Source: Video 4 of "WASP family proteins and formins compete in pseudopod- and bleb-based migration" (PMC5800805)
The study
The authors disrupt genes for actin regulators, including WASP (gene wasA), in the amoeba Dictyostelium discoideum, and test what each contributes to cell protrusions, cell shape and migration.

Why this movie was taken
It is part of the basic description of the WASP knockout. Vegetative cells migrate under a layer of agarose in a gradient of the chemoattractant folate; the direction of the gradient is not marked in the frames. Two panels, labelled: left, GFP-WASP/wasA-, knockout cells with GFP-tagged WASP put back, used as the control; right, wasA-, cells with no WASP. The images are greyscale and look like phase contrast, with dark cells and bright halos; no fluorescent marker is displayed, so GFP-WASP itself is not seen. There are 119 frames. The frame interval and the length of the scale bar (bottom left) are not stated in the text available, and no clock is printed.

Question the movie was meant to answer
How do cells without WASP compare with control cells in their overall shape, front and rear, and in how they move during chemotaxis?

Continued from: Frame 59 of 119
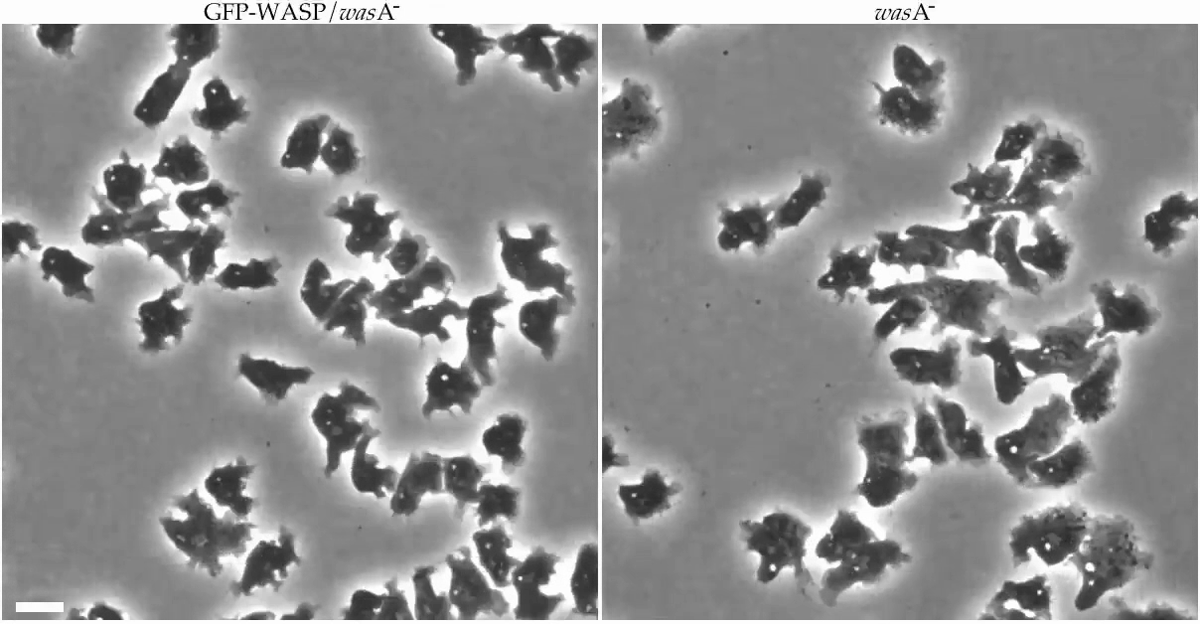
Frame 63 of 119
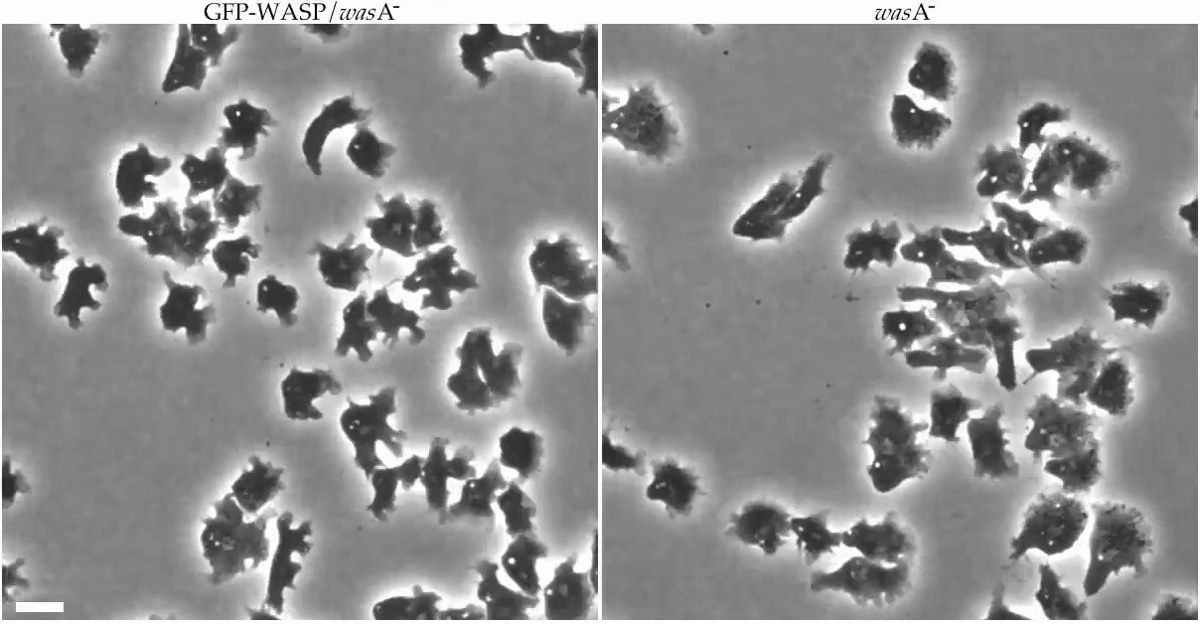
Controls rebuild their outline by making new pseudopods while clearing old ends. A tapered control rounds up within about two frames, then pushes out lobes that leave it C-shaped. A larger one absorbs its pointed rear and forks its front, though it then stretches back toward a neighbour. A long control draws in its far end and settles beside the cell it had reached.

Without WASP, rear clearance remains uneven. The crowded knockout's long taper finally creeps forward with the body but stays narrow. A cell behind it leaves specks joined to its edge by fine threads, probably retraction fibres. A large knockout keeps its tapered, club-like rear beneath a broad, ragged front. The end-to-end knockout pair now partly overlaps side by side, again mimicking one long cell.

The two knockouts that had slid over each other pull apart and head in different directions, briefly still in contact. They were separate cells beforehand, so this is not division. One carries a thin, straight tail that lasts about five frames in all before it is gathered. Contractile or adhesive defects remain inferred, not seen.

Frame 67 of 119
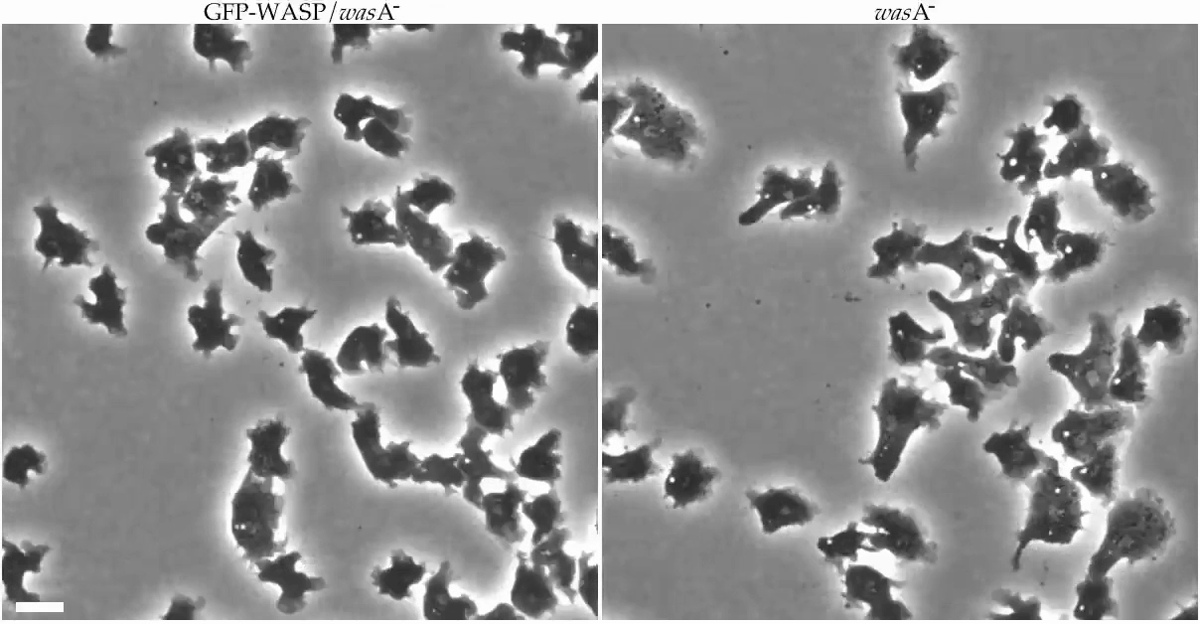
Rear clearance is quick in several controls over this interval. One draws out a narrow tail and takes it back within about two frames; another absorbs a hooked side lobe, and the crescent-shaped cell gathers in its arm and becomes compact beside its neighbour. A linked control shape separates into two cells; a thin looped thread on one, probably a retraction fibre, is gone by the end. Controls still elongate: one that reaches the cell ahead becomes a smooth spindle, so contact probably shapes it.

Among the WASP-null cells, one tail tip stays nearly fixed as the body draws away, narrowing to a thin thread. A compact knockout pushes its broad front forward while its rear lags, making a thick new tail, and the club-like rear nearby moves up without disappearing. This fits front extension outpacing contraction, release or membrane recovery. The narrow point on one cell of the upper pair differs: its tip moves outward, so it is probably a protrusion. The rod-like pair opens up again as two cells.

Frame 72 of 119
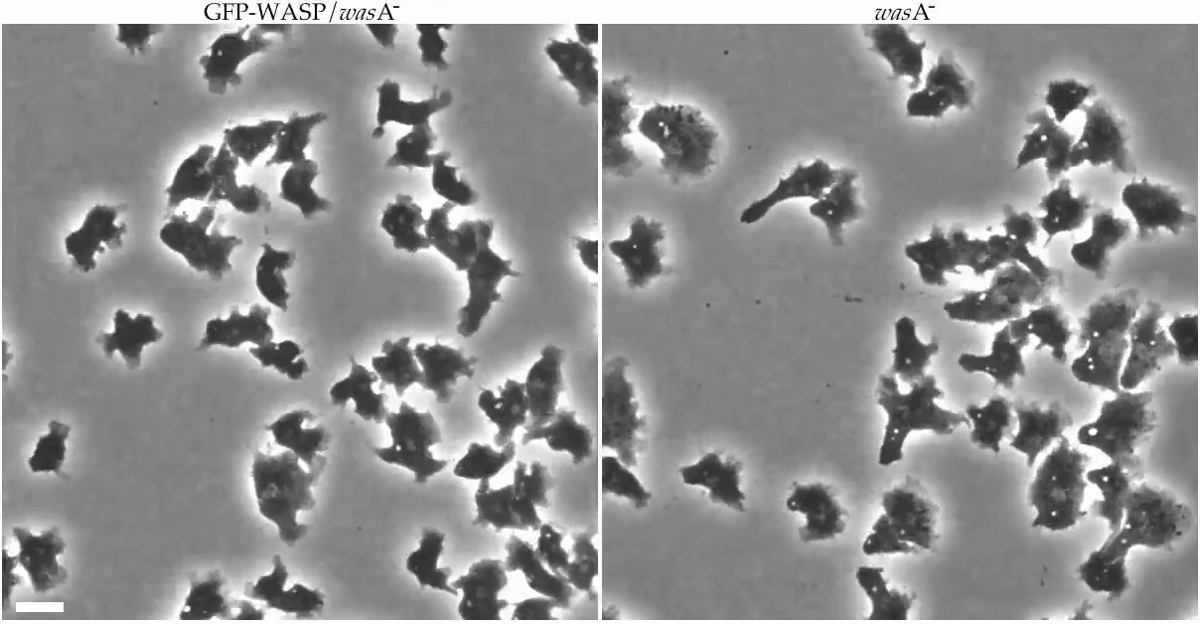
Rear adhesion without WASP can be strong, yet still give way. The knockout tail that had thinned to a thread keeps its tip nearly fixed for about two more frames, then comes free within one, and the cell soon becomes a compact oval. Release after tension builds would fit, though force is not measured. Another knockout, beside a close neighbour, keeps its club-shaped rear tip in place while its front arcs forward, so its tail lengthens. The large cell with the club-like rear also retains it as a new pointed lobe reaches forward.

Among controls, a narrow tail between neighbours is absorbed within about two frames. The contact-shaped spindle rounds up and sprouts lobes, and a long, bent cell becomes compact after leaving its neighbour. One control does elongate, but its narrow end moves outward as another lobe advances, suggesting competing protrusions rather than a stuck rear. Slower rear clearance in the knockout still fits, with wide variation.

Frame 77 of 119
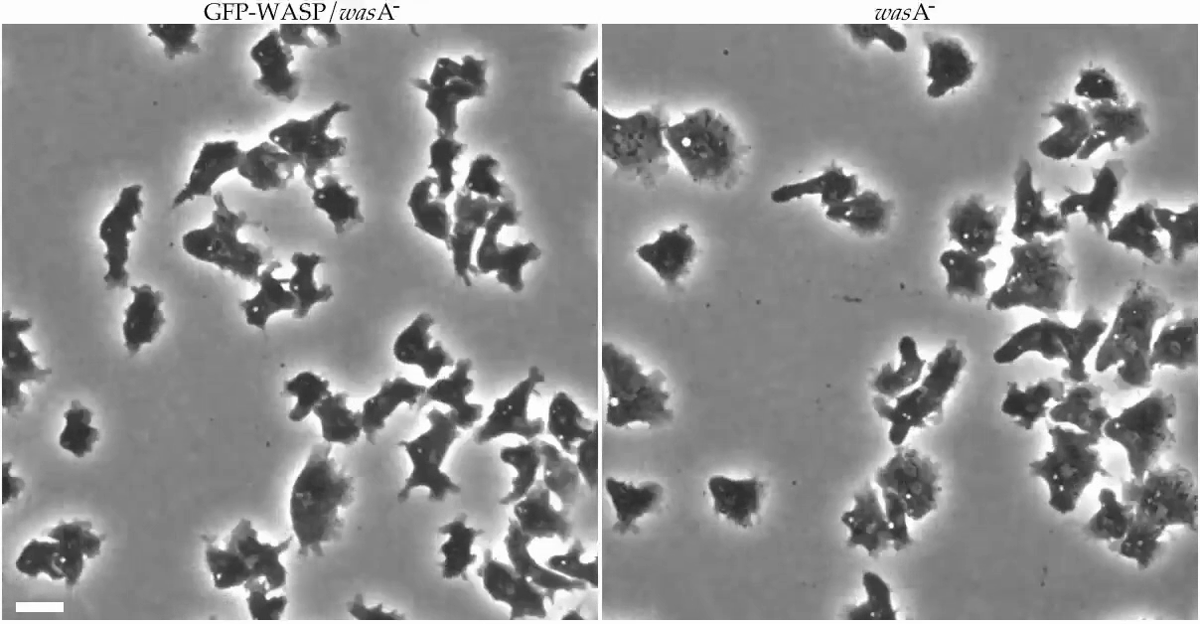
Uneven rear release continues without WASP. The club-tailed knockout trailing behind the group holds its rear tip almost still for about three frames, then the tip slides forward while staying narrow. Its outline and that of the ragged neighbour ahead of it, briefly joined in an arc, become distinct again. The larger club-rear knockout withdraws its side-pointing lobe and elongates alongside a neighbour; its rear creeps up only slightly. Another knockout keeps a tapered rear while pressed against a cell ahead, so the pair looks like one bent cell. The large knockout that had been crowded also still tapers behind, whereas isolated ones stay compact, so persistent tails vary from cell to cell.

Controls differ in degree. One long cell in a cluster gathers its tail over about four frames and becomes lobed, but another keeps a pointed tail for most of the interval. A star-shaped control lengthens and then shortens, while an isolated one becomes a long spindle across its path, probably through competing pseudopods. Rear adhesion is thus shared; weaker contraction or membrane recovery in the knockout remains inferred.

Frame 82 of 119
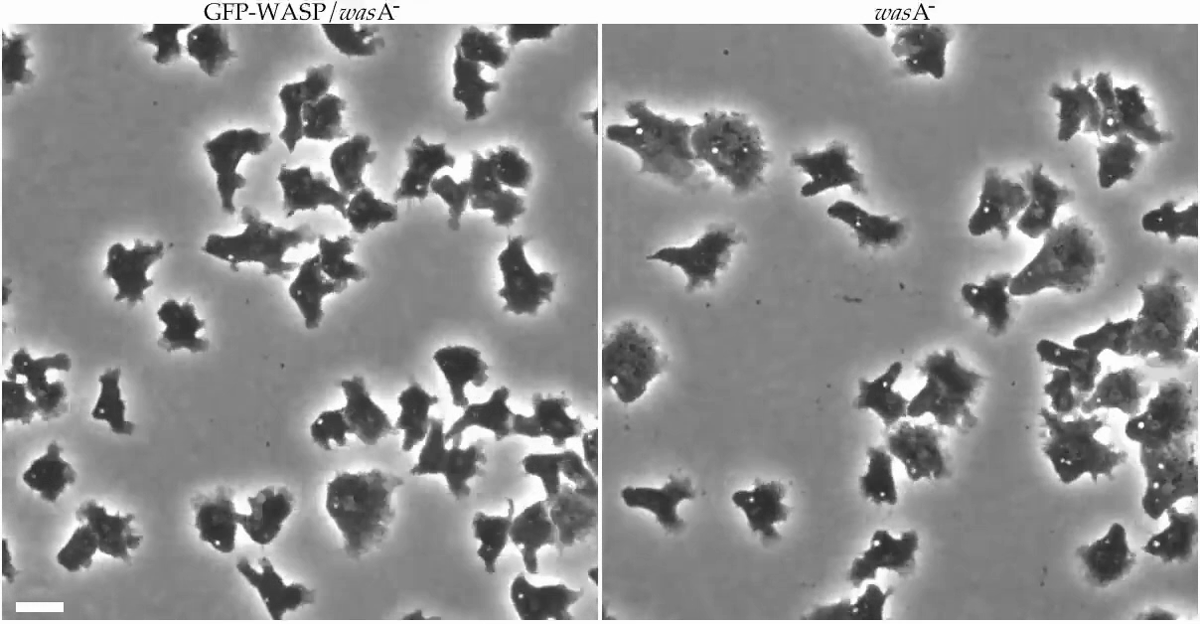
Tail formation without WASP does not require crowding. One isolated knockout keeps its rear tip almost still while its broad front advances, drawing the rear to a fine point. Another forms a blunt, narrow stalk the same way, and a third grows a point that is largely gathered in by the end. Fronts thus still push well, but rear release lags, probably through adhesion that contraction or membrane recovery overcomes slowly.

Clearance continues elsewhere. The club-tailed knockout shortens its tail over about three frames to a stub, while the neighbour it leaves tapers behind. The larger club-rear knockout spreads broadly.

A control absorbs its pointed tail within about two frames, then forms another taper. The long control spindle becomes compact and many-lobed, and another control becomes a fan with a narrow rear, so tapering is shared. Two control bodies end joined by a narrow bridge, through either division or contact.

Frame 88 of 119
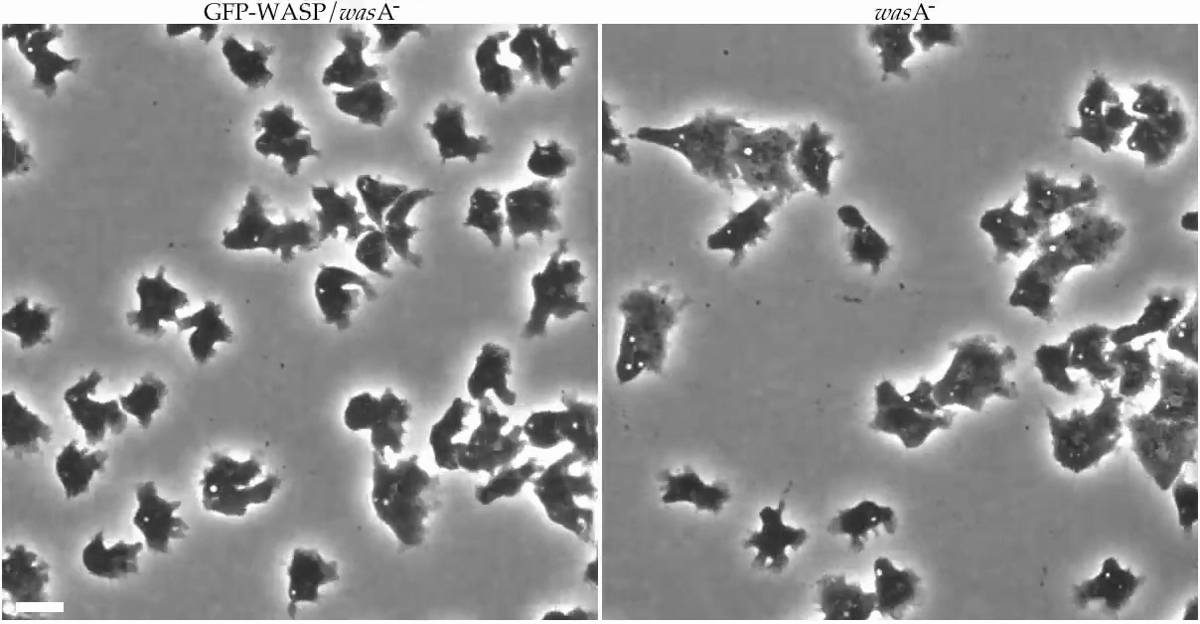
WASP-null cells can clear a stalk, but after a delay that differs from cell to cell. The isolated knockout with a blunt stalk holds its tip nearly still for about three frames as the front works, then draws it in over the next few and becomes a short rod. The fine-pointed one collects its tail within two frames, as fast as controls. Another isolated knockout instead turns its front while its rear stays put as a rounded knob behind a narrow neck. The large knockout that was once crowded still carries its tapered rear, which narrows as the tip creeps forward; the other large cell, with the former club, now has only a short rear, with a smaller knockout pushing up behind it. Another becomes star-shaped, with a thin thread, probably a retraction fibre.

Controls mostly reset sooner: the fan's narrow rear is absorbed within a frame, and a spindle's sharp tail lasts a few frames, then vanishes quickly. A hooked tail also lasts about three frames, so the ranges overlap. The bridged control bodies do not part but fold into a C, weakening the division reading. Lingering adhesion against modest contraction still fits.

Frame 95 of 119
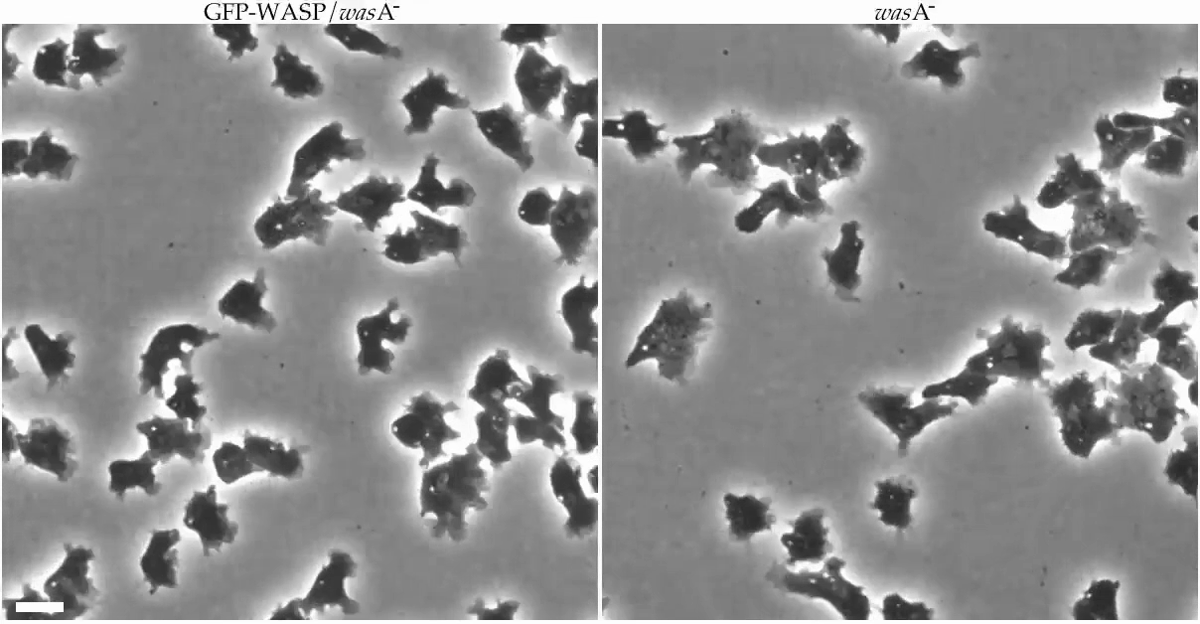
WASP-null cells keep clearing their rears late and unevenly. One isolated knockout advances its broad, ragged front while the rear tip barely moves, drawing a blunt rear into a narrow taper; that tail shortens to a point by the end. The large, once-crowded cell finally gathers its taper by about frame 91, having kept a narrow rear for some forty frames, so even this persistent tail was slow rather than fixed. The knobbed cell absorbs its knob within about three frames, and the star-shaped cell loses its thread on a similar timescale. Delayed release with eventual contraction or membrane recovery fits best, though none is measured.

The other large knockout now seems to trail a long taper, but that is the small cell behind it stretched end to end, so the outline is not one cell's tail.

Controls overlap with this. One tail lasts two or three frames before collapsing, while another is absorbed within about two. The hooked control fills in its gap, becomes compact, then splits its front into two lobes, and the pair that had folded into a C shows two abutting bodies again. Front remodelling is therefore active in both strains.

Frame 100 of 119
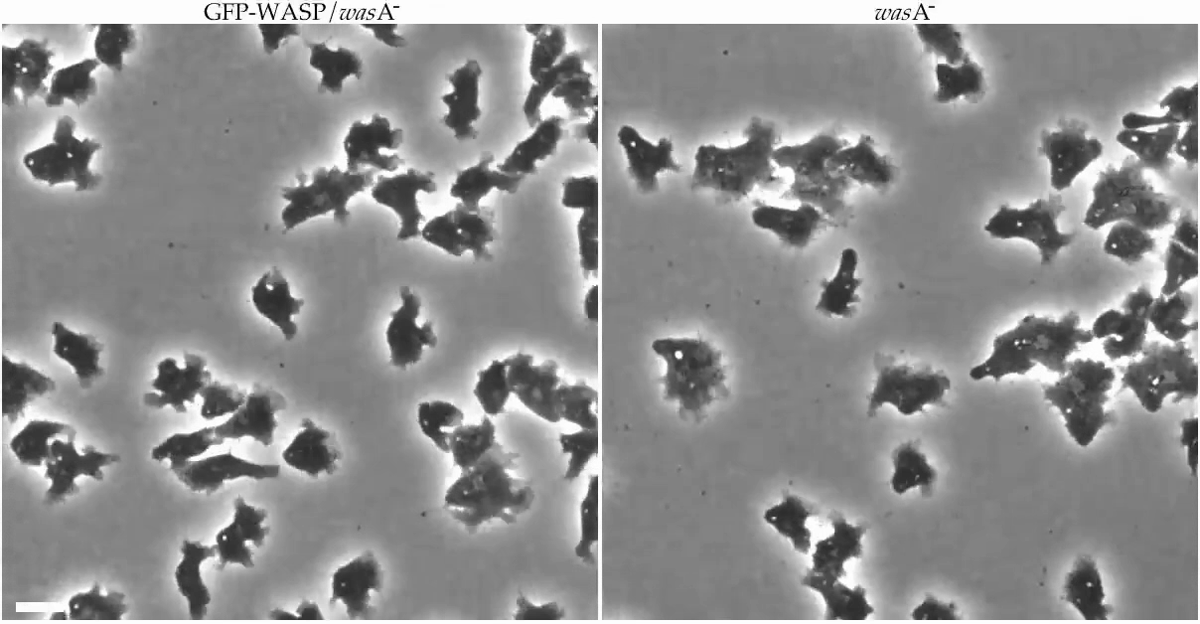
WASP-null rears still span the full range from quick to slow. One knockout beneath a group absorbs its club-shaped tail within about a frame, as fast as any control. Another, at the edge of a group, keeps its blunt rear almost fixed throughout while its front only rearranges, so that cell makes little net progress. An isolated knockout narrows its rear into a rounded stalk whose tip creeps forward without being absorbed. The small knockout stretched behind the large one parts from its own follower, exposing a real narrow tail with a small knob that shortens only partly over three frames. The large, once-crowded cell, rid of its taper, spreads its front into a triangular fan over a short, pointed rear.

Controls carry narrow ends too. Two isolated cells hold hooked side processes, one with a ruffled tip, for about three frames and then lose them; the uneven frame spacing makes that loss look more abrupt than it may be. A large control draws its rear into a spike, then a thread still fastened to one fixed point. The folded control pair parts into two cells. Rear attachment therefore occurs with WASP present, and release probably needs contraction to overcome it in both strains.

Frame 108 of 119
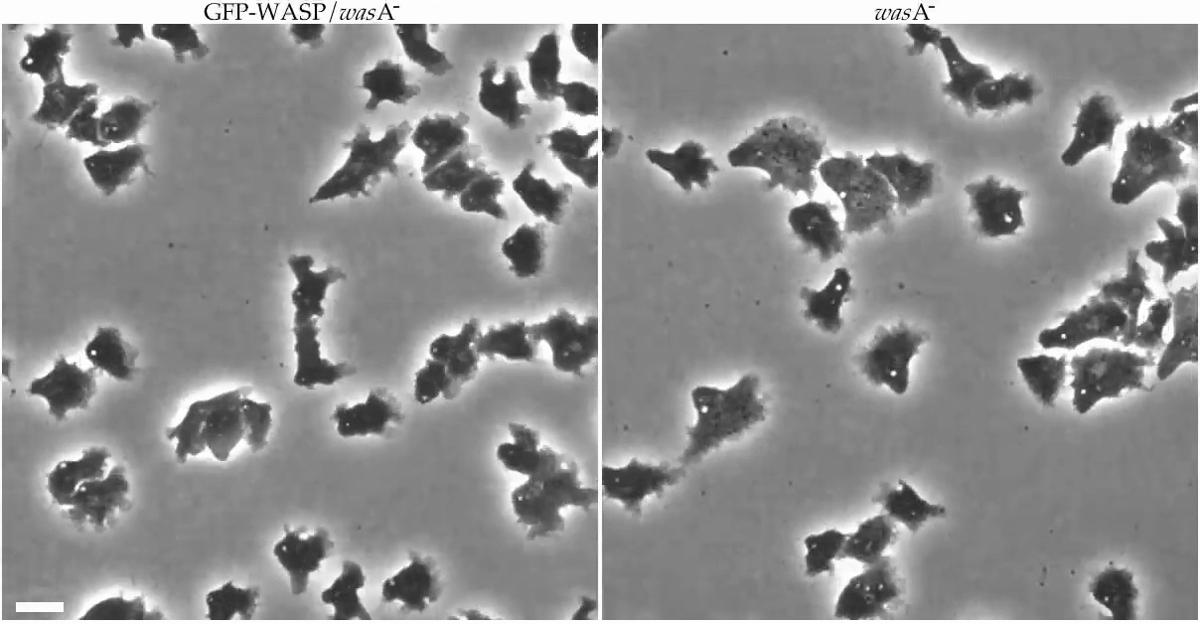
Contact and rear retraction shape both strains here, and controls show the same false rods noted in knockouts. Two separate controls meet and line up end to end as an upright, L-shaped form with a visible junction; two others touch and join a chain, so neither outline is one stretched cell. Control rears also stick. The large control's thread stays fastened to one point for about three more frames as the body moves off, then comes free and is gathered; another keeps its rear tip almost fixed for about three frames while its ragged front advances, drawing the back into a sharp point. Rear attachment therefore resists forward movement even with WASP present.

Among the knockouts, the rounded stalk on the isolated cell shortens gradually to a stub. The small cell with the knobbed tail separates from the large one and gathers its rear. Another star-shaped knockout rounds up while lagging behind its neighbours. A broad one becomes joined to a follower by a thin strand, although its body moves little; contact or outgrowth therefore fits as well as a stuck rear. Two others trail a narrow or thick rear behind broad fronts. Slow, variable clearance remains plausible, with substantial overlap between strains.

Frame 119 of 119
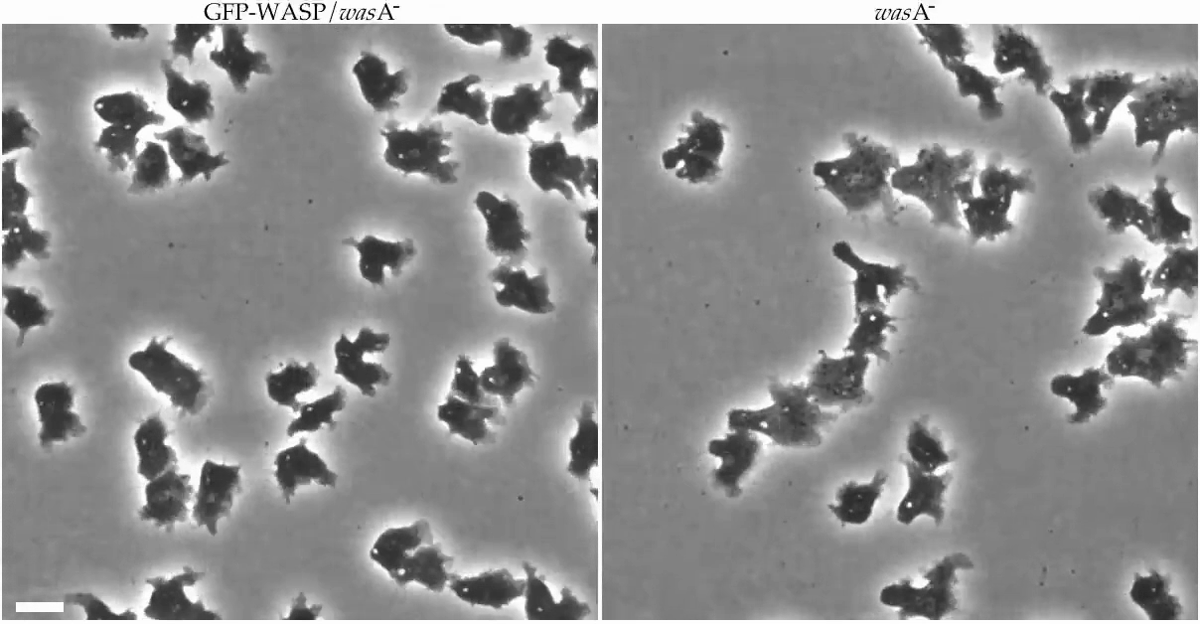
Controls again collect their rears within a short, clear sequence. The sharp-tailed control first throws an arm toward a neighbour, withdraws it by about the fifth frame, then absorbs its rear point and ends broad with a ragged front. Another holds a fine tail for several frames before clearing it, and a third draws out a narrow tail that is gone two frames later. The L-shaped pair parts into two cells.

Without WASP, one cell's rear creeps for about seven frames while its front swings aside and pushes out, leaving a rounded knob on a narrow neck. It sits at one end of a curved chain of separate cells, not one giant tail. The strand-linked follower closes up behind its neighbour, which favours contact over a stuck rear.

Across the movie, WASP loss spares pseudopod formation and direction choice but slows travel: separate knockout cells cover about a fifth less path per unit time than controls, on similarly straight courses. Lingering, smooth club-like rears are the likeliest reason, probably from poorer contraction, release or membrane recovery, but overlap is large and no cause is tested here.

